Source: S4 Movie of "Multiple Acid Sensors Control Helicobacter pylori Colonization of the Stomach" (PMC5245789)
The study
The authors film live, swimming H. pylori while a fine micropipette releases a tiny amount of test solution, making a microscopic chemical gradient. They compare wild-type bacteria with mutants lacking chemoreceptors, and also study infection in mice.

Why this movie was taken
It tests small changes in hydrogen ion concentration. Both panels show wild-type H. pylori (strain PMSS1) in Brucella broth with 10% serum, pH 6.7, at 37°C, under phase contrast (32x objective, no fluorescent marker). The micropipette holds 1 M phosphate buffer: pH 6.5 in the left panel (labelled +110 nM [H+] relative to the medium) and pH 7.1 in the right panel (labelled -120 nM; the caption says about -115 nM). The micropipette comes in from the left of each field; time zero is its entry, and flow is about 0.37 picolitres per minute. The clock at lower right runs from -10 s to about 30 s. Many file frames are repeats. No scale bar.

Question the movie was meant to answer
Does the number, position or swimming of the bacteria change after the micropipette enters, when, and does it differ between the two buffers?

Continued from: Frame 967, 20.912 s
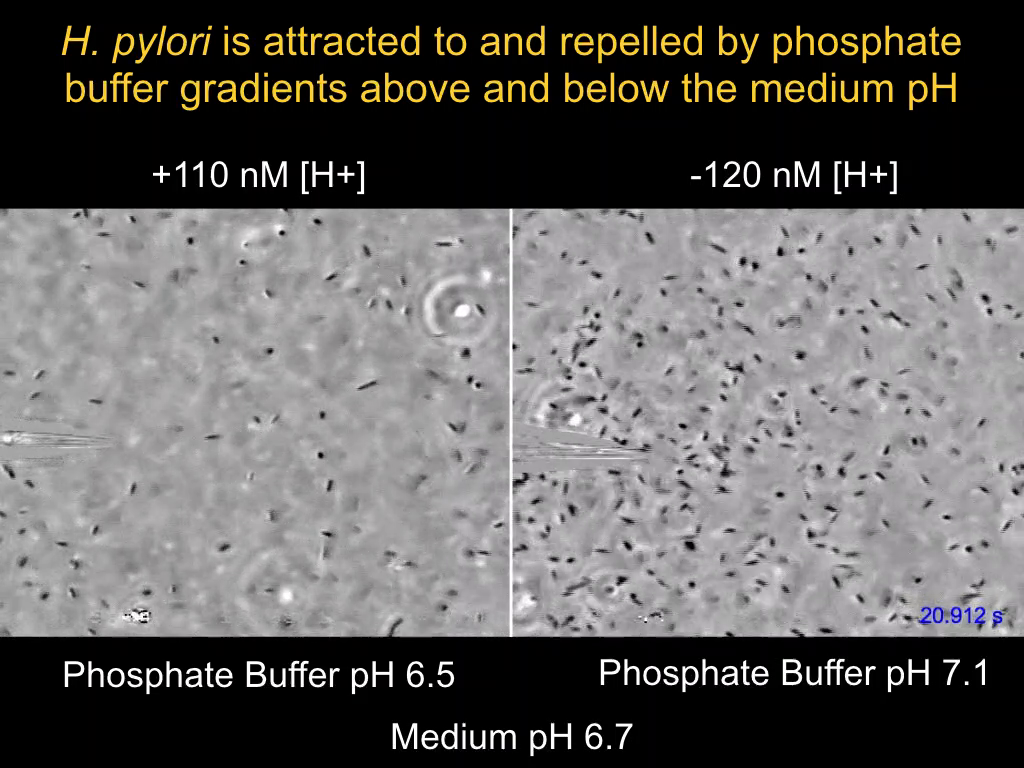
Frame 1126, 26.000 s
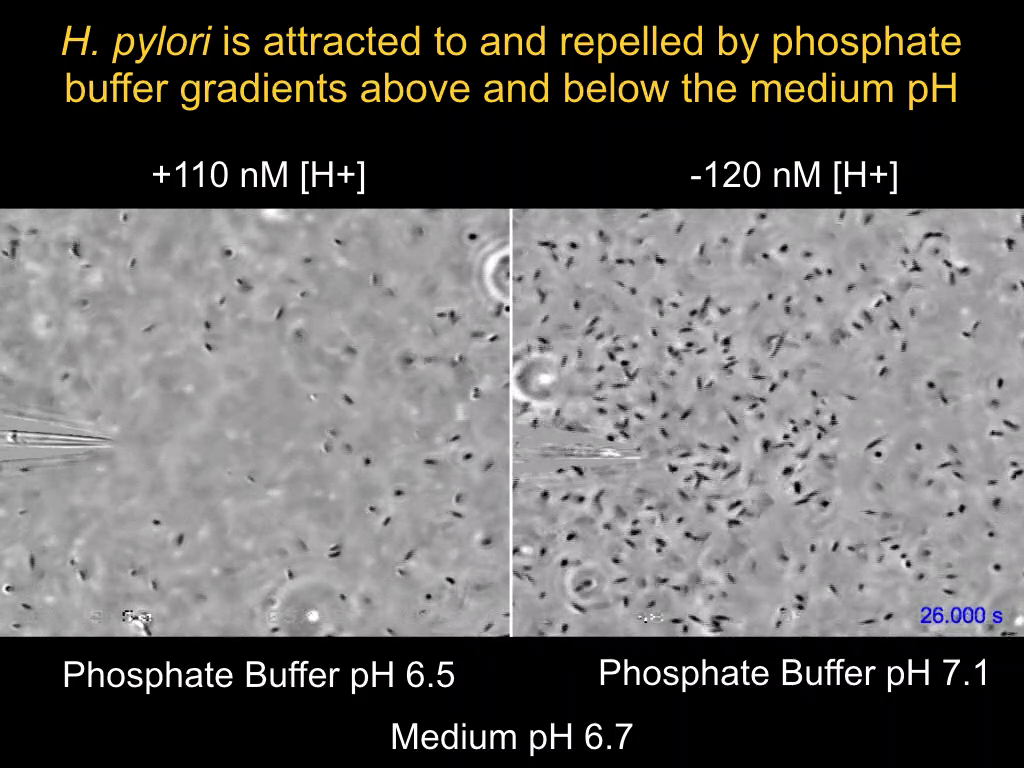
The *H. pylori* cells keep responding oppositely while both fields change more slowly. At pH 7.1, visible cells increase by under a tenth, with most of the gain above the pipette, and the halo remains densest beside and ahead of the tip. The far side looks patchy from moment to moment but is not emptied: it holds at least as many cells as at 20.9 s and more than before the pipette entered. The crowd is therefore a gradual rise toward the source rather than a halo with a sharp edge. Cells still change places and angles throughout, as expected if longer runs toward lower H+ retain them without trapping them.

At pH 6.5, usually only two or three swimmers lie within about ten body lengths ahead of the tip, as for many seconds past, and rods along the shaft come and go. Cells are commonest on the far side, so the gap is still local, yet even there they are clearly fewer than before entry, and the whole field holds less than half its earlier number.

The large particle beside the pH 7.1 shaft still drifts backward, yet the crowd lies ahead of the tip, so flow does not explain it. At pH 6.5 outward drift continues and may help thin the outer region.

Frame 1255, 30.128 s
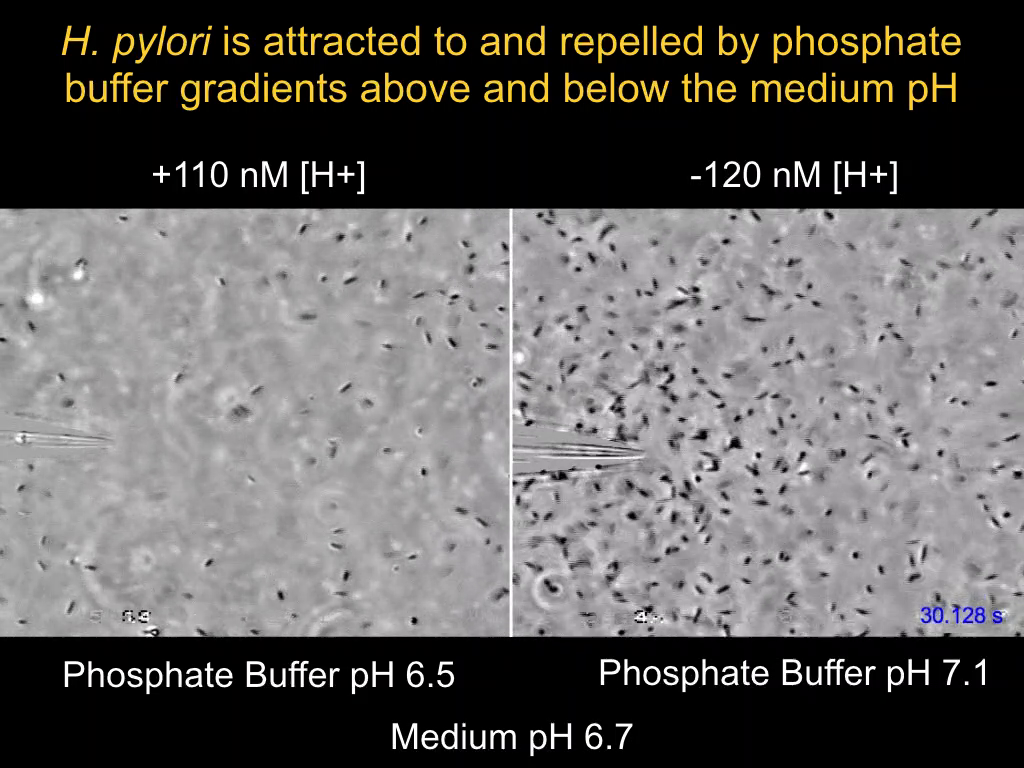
The *H. pylori* cells keep both responses to the end, about 30 s after the pipettes appeared. At pH 7.1 the crowd has levelled off: visible number fluctuates around twice its value before entry, and about three times as many cells as before lie within ten body lengths ahead of the tip. Rods crowd the tip and both sides of the shaft while continuing to change places, so arrivals and departures now roughly balance. At pH 6.5 a few swimmers re-enter ahead of the tip, yet the area next to it stays almost empty and the field as a whole declines slightly further. Acid probably biases reversals without stopping cells from entering.

The large particle beside the pH 7.1 shaft drifts backward only a few body lengths, again too slowly to build this crowd.

Opposite responses support H+ sensing. Other work names TlpB and TlpD as the main acid receptors, with a subtle role for TlpA (PMC8406319). In this study's companion movies, however, cells lacking TlpB still flee hydrochloric acid, cells lacking both TlpA and TlpD hardly clear, and cells lacking TlpD do not gather around pH 9.2 phosphate. Wild-type cells alone cannot show which receptors act here, and the two buffers also differ in phosphate ionization and probably counterions.

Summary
*H. pylori* swims with polar flagella. From other work, its chemoreceptors act through CheA and CheY to set flagellar direction; an attractant lowers the clockwise, slower backward mode and makes reversals rarer (PMC7834020).

From -10 s to pipette entry at about -0.4 s, the cells swam in all directions in both fields, without gathering or clearing. Until about 0.5 s the pipettes shook and pushed liquid locally, shifting one object on the glass, and faint cells vanished from view in both fields, but the populations did not reorganise. The tips were nearly still by 1.5 s.

Cells may have begun leaving the pH 6.5 tip by 1 to 1.5 s. Within ten body lengths ahead of it they were below half their earlier number by 2 to 2.5 s, and almost gone by 6.6 s. In the pH 7.1 field numbers rose from about 4 s, doubled near the tip by 5 s, and levelled off after about 22 s. The pH 6.5 field went on emptying to the end. Cells still entered the cleared zone and kept changing places in the halo, which suggests biased swimming rather than a barrier or trapping. The drift of non-swimming particles explains neither pattern.

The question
Yes: number and position change, in opposite directions, and repulsion shows first. At pH 6.5 a clearing is evident from 2 to 2.5 s (compare 0.176 and 9.680 s), and by 30.128 s the field holds about 60% fewer visible cells than at -10.000 s. At pH 7.1 visible cells increase from about 4 s; by 30.128 s they are about twice as numerous as before entry (compare -0.496 s), and about threefold within ten body lengths ahead of the tip.

The movie answers this clearly for number, position and timing, although each buffer has one recording. For swimming it gives a partial answer: cells remain motile in both fields, and moving cells at pH 6.5 slow by about a quarter, from six to seven body lengths per second to about five, from 2 s on, while those at pH 7.1 do not slow. Reversal rates cannot be measured reliably on such short, crowded paths. Companion movies supply controls: with hydrochloric acid, cells lacking CheW keep their number and cells lacking TlpA and TlpD lose about a quarter, against more than half in wild type; around pH 9.2 phosphate, cells lacking TlpD do not gather. The pipette and its flow alone therefore do not cause most of the response.

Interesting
1. Cells respond many body lengths from a very slow source. Diffusion should dilute the buffer roughly ten-thousand-fold at 10 µm, and the medium also buffers pH. The cells may detect H+ changes far below 100 nM, or may partly sense phosphate species or counterions. Hydrochloric acid repels them in companion movies, so phosphate is not needed for repulsion, and phosphate at pH 9.2 does not attract cells without TlpD. The response is clear; its exact cause is uncertain. Imaging local pH, and testing pH 6.7 phosphate and non-phosphate alkaline buffers, would help.

2. Visible cell number changes across whole fields, not just near the tips. Cells probably enter or leave from other depths and from outside the view, with outward drift perhaps adding to the pH 6.5 loss. I am moderately sure, because cells lacking CheW kept their number under hydrochloric acid, although cells lacking TlpA and TlpD still lost some. Three-dimensional tracking with a buffer-free pipette would test it.

3. Slower swimming at pH 6.5 could mean more time in the slower backward mode, more frequent reversals, or that the fastest cells had left. The slowing is measured but modest; its cause is a guess. High-speed tracking of reversals and speed against distance, in wild type and *cheY* or receptor mutants, could separate these and also show why the attracted halo stays loose.

